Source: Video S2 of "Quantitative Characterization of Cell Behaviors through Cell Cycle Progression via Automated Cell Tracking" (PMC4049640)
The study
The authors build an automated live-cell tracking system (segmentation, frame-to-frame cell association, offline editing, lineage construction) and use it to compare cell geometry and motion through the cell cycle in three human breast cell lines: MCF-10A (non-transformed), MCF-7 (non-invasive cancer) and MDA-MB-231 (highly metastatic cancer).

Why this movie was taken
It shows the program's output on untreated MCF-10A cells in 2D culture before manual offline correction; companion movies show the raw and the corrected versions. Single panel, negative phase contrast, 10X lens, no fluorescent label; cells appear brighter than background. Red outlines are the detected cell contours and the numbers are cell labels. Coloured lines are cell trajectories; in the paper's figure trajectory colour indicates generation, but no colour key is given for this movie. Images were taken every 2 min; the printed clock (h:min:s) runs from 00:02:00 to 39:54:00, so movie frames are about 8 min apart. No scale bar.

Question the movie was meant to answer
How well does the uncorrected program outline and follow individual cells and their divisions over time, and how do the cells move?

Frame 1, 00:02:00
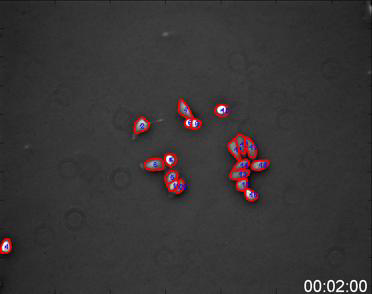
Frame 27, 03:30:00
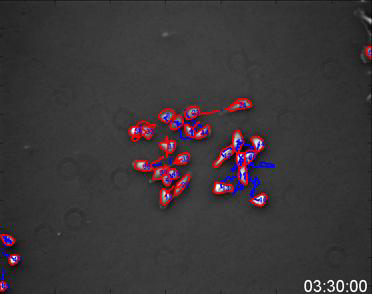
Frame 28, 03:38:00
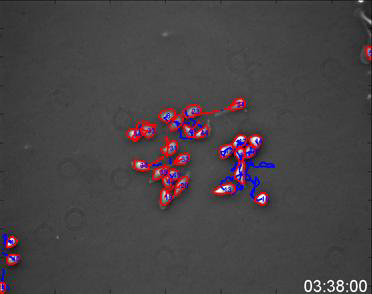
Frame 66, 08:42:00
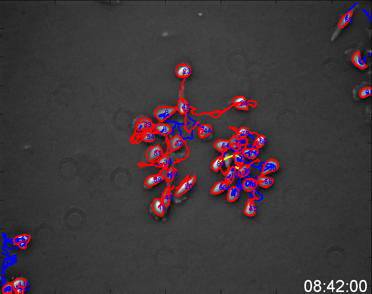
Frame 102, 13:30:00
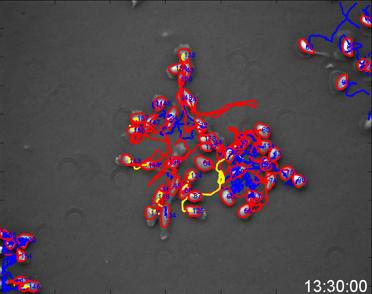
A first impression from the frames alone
A daughter cell crawls out, returns and goes out again along nearly the same line, reversing at a similar distance. After the early split, one daughter moved far from the upper cells, kept a long process pointing back along its path, returned by about 04:10, then made a second excursion. The outward and return tracks form two close parallel lines ending at similar points on otherwise empty, featureless substrate. A random walker would not be expected to repeat its path. In other epithelial cells, migrating cells deposit a matrix footprint that later guides them and can cause back-and-forth motion, so a self-laid track is a plausible cause here. A retained retraction fibre or adhesive tether to the sister is an alternative. The second excursion could belong to another cell if labels changed at the meeting point.

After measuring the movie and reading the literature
One lone breast cell retraces its own path
In one recording, one of 287 tracked non-cancer breast cells went out and back twice between nearly the same two places and moved faster over crossed ground, which fits a footprint left on the dish but was not tested.

What is untested comes first: nothing in these files shows a deposit on the dish, and the general test I could run, whether other isolated cells steer onto visited ground, was not significant. The case rests on 1 cell of 287 tracks in 1 recording.

What is seen is clear. Soon after the movie begins a rounded MCF-10A cell divides and one daughter crawls onto bare dish. The first reader saw it return and go out again; the raw and corrected videos show two full round trips in about ten hours. Identity is secure: no other cell came within 12 px in frames 6-84, and largest steps were under 8 px. Drift was negligible.

It used the same stations: far rests at x about 265 and 267, home rests at 229.4 both times. Passes overlapped by 0.4 to 2.6 px on average, against a 12 px body, although the last two bow to opposite sides. The track ranks first of 287 for reversals and tightness, but was picked because it looked odd. A random-walk simulation never matched three tight reversals, yet in the matched window the cell scored only two, so I do not use that as a probability. With shared endpoints granted, other cells' runs match as closely in 1.1% of triples after alignment and 14% by raw offset. The parallel lines are thus weak evidence; the repeated stations are better.

The informative measurement is speed: 1.9 px per frame onto uncovered ground, 4.46 onto covered ground (17 and 26 steps). Most covered steps were homeward, but outward steps alone still differ, about 3.6 against 1.9 (8 and 17 steps). On the second outing it paused at the old limit, then crept about 12 px farther. Some slow steps lie near turning points, where any cell slows, and it passed the old limit instead of reversing there.

This resembles MDCK and Caco2 cells, which widen their oscillations over stained fibronectin and laminin footprints on printed lines (PMC8257581). Other isolated cells here also moved slightly faster onto visited ground.

A tether fits poorly: the division thread faded by frames 14-20 and none was detectable before the second reversal. Colony attraction is the serious rival, because both returns end beside colony cells and the first homeward process met a neighbour.

The source paper assigns back-and-forth movement to MDA-MB-231, yet Fig 16A plots an isolated MCF-10A cell with a seemingly retraced stretch, undiscussed. My verdict: a real event and a possible new example of a known behaviour, about 50% likely footprint-guided. Staining fixed paths, or conditioned against fresh patches, would decide.

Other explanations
Return to the colony by attraction or adhesion, with two outings from the same gap (about 25%). FOR: 2 of 2 returns end beside colony cells; on return 1 the homeward process met a neighbour's process about f30-31; overlap given endpoints is 14% by raw offset. AGAINST: does not predict the stop at the old far limit or slower steps beyond it.
Autonomous front-rear polarity switching (about 12%). FOR: a process leads the body at f22-28 and f40-45. AGAINST: explains the axis, not the shared far stop.
Retained tether or retraction fibre (about 8%). FOR: thread at f8-12 (ridge 10.6-14.7 on f8-10, 7.7 on f12, against 2.7-4.4 off-path); process at f26-29. AGAINST: ridge equals background at f16-20 and f52-62 (6.7 vs 6.9 at f60) and is only about 1 above it at f64-66. A sub-resolution fibre is not excluded.
Fixed dish feature (about 4%). A static ring lies near (258,113); similar rings are scattered over the field before cells arrive and look like optical dust.
Tracking error: <1%.

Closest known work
PMC8257581 (opened in passages) is nearest: MDCK and Caco2 on fibronectin lines reverse at the edge of visited ground and widen their oscillations; fibronectin and laminin footprints were stained; runs often >100 um/h; 2D effects tested on conditioned substrates. Same: retracing, growing amplitude, faster movement on conditioned ground; first return here is about 6.7 px/frame, about 105 um/h at the inferred scale. Differs: MCF-10A (no match to MCF found there), unpatterned dish, beside a colony, one cell, no stain. RPE1 there oscillated without growing amplitude and the authors left another origin open. What is left as new: one suggestive example in another epithelial line on an open surface.
PMC2835765 (opened by keyword only): MCF-10A bimodal random walk on plastic with time to lay matrix; no match for reversal, retracing or memory terms.
PMC3341393 (listing only): keratinocytes and other Lm332-expressing lines deposit laminin-332 in specific patterns.
PMC10431708 (listing only): fibroblast-deposited membranous tracks guide cancer cells.

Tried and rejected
Label swap, drift, duplicated frames: rejected. Visible tether at the second reversal: none by the ridge measure that finds the f8-12 thread. Simulated-walk result (0 of 4,000): not used as a p-value, because the focal cell scored 2, not 3, reversals in the matched window. Overlap as proof by itself: weakened, 14% by raw offset. Preference of other cells for visited ground: all non-focal cells 0.577 vs 0.522 (CI of excess 0.012-0.101), isolated cells not significant; confounded by colony attraction. No print report of MCF-10A retracing or footprints found in searches.

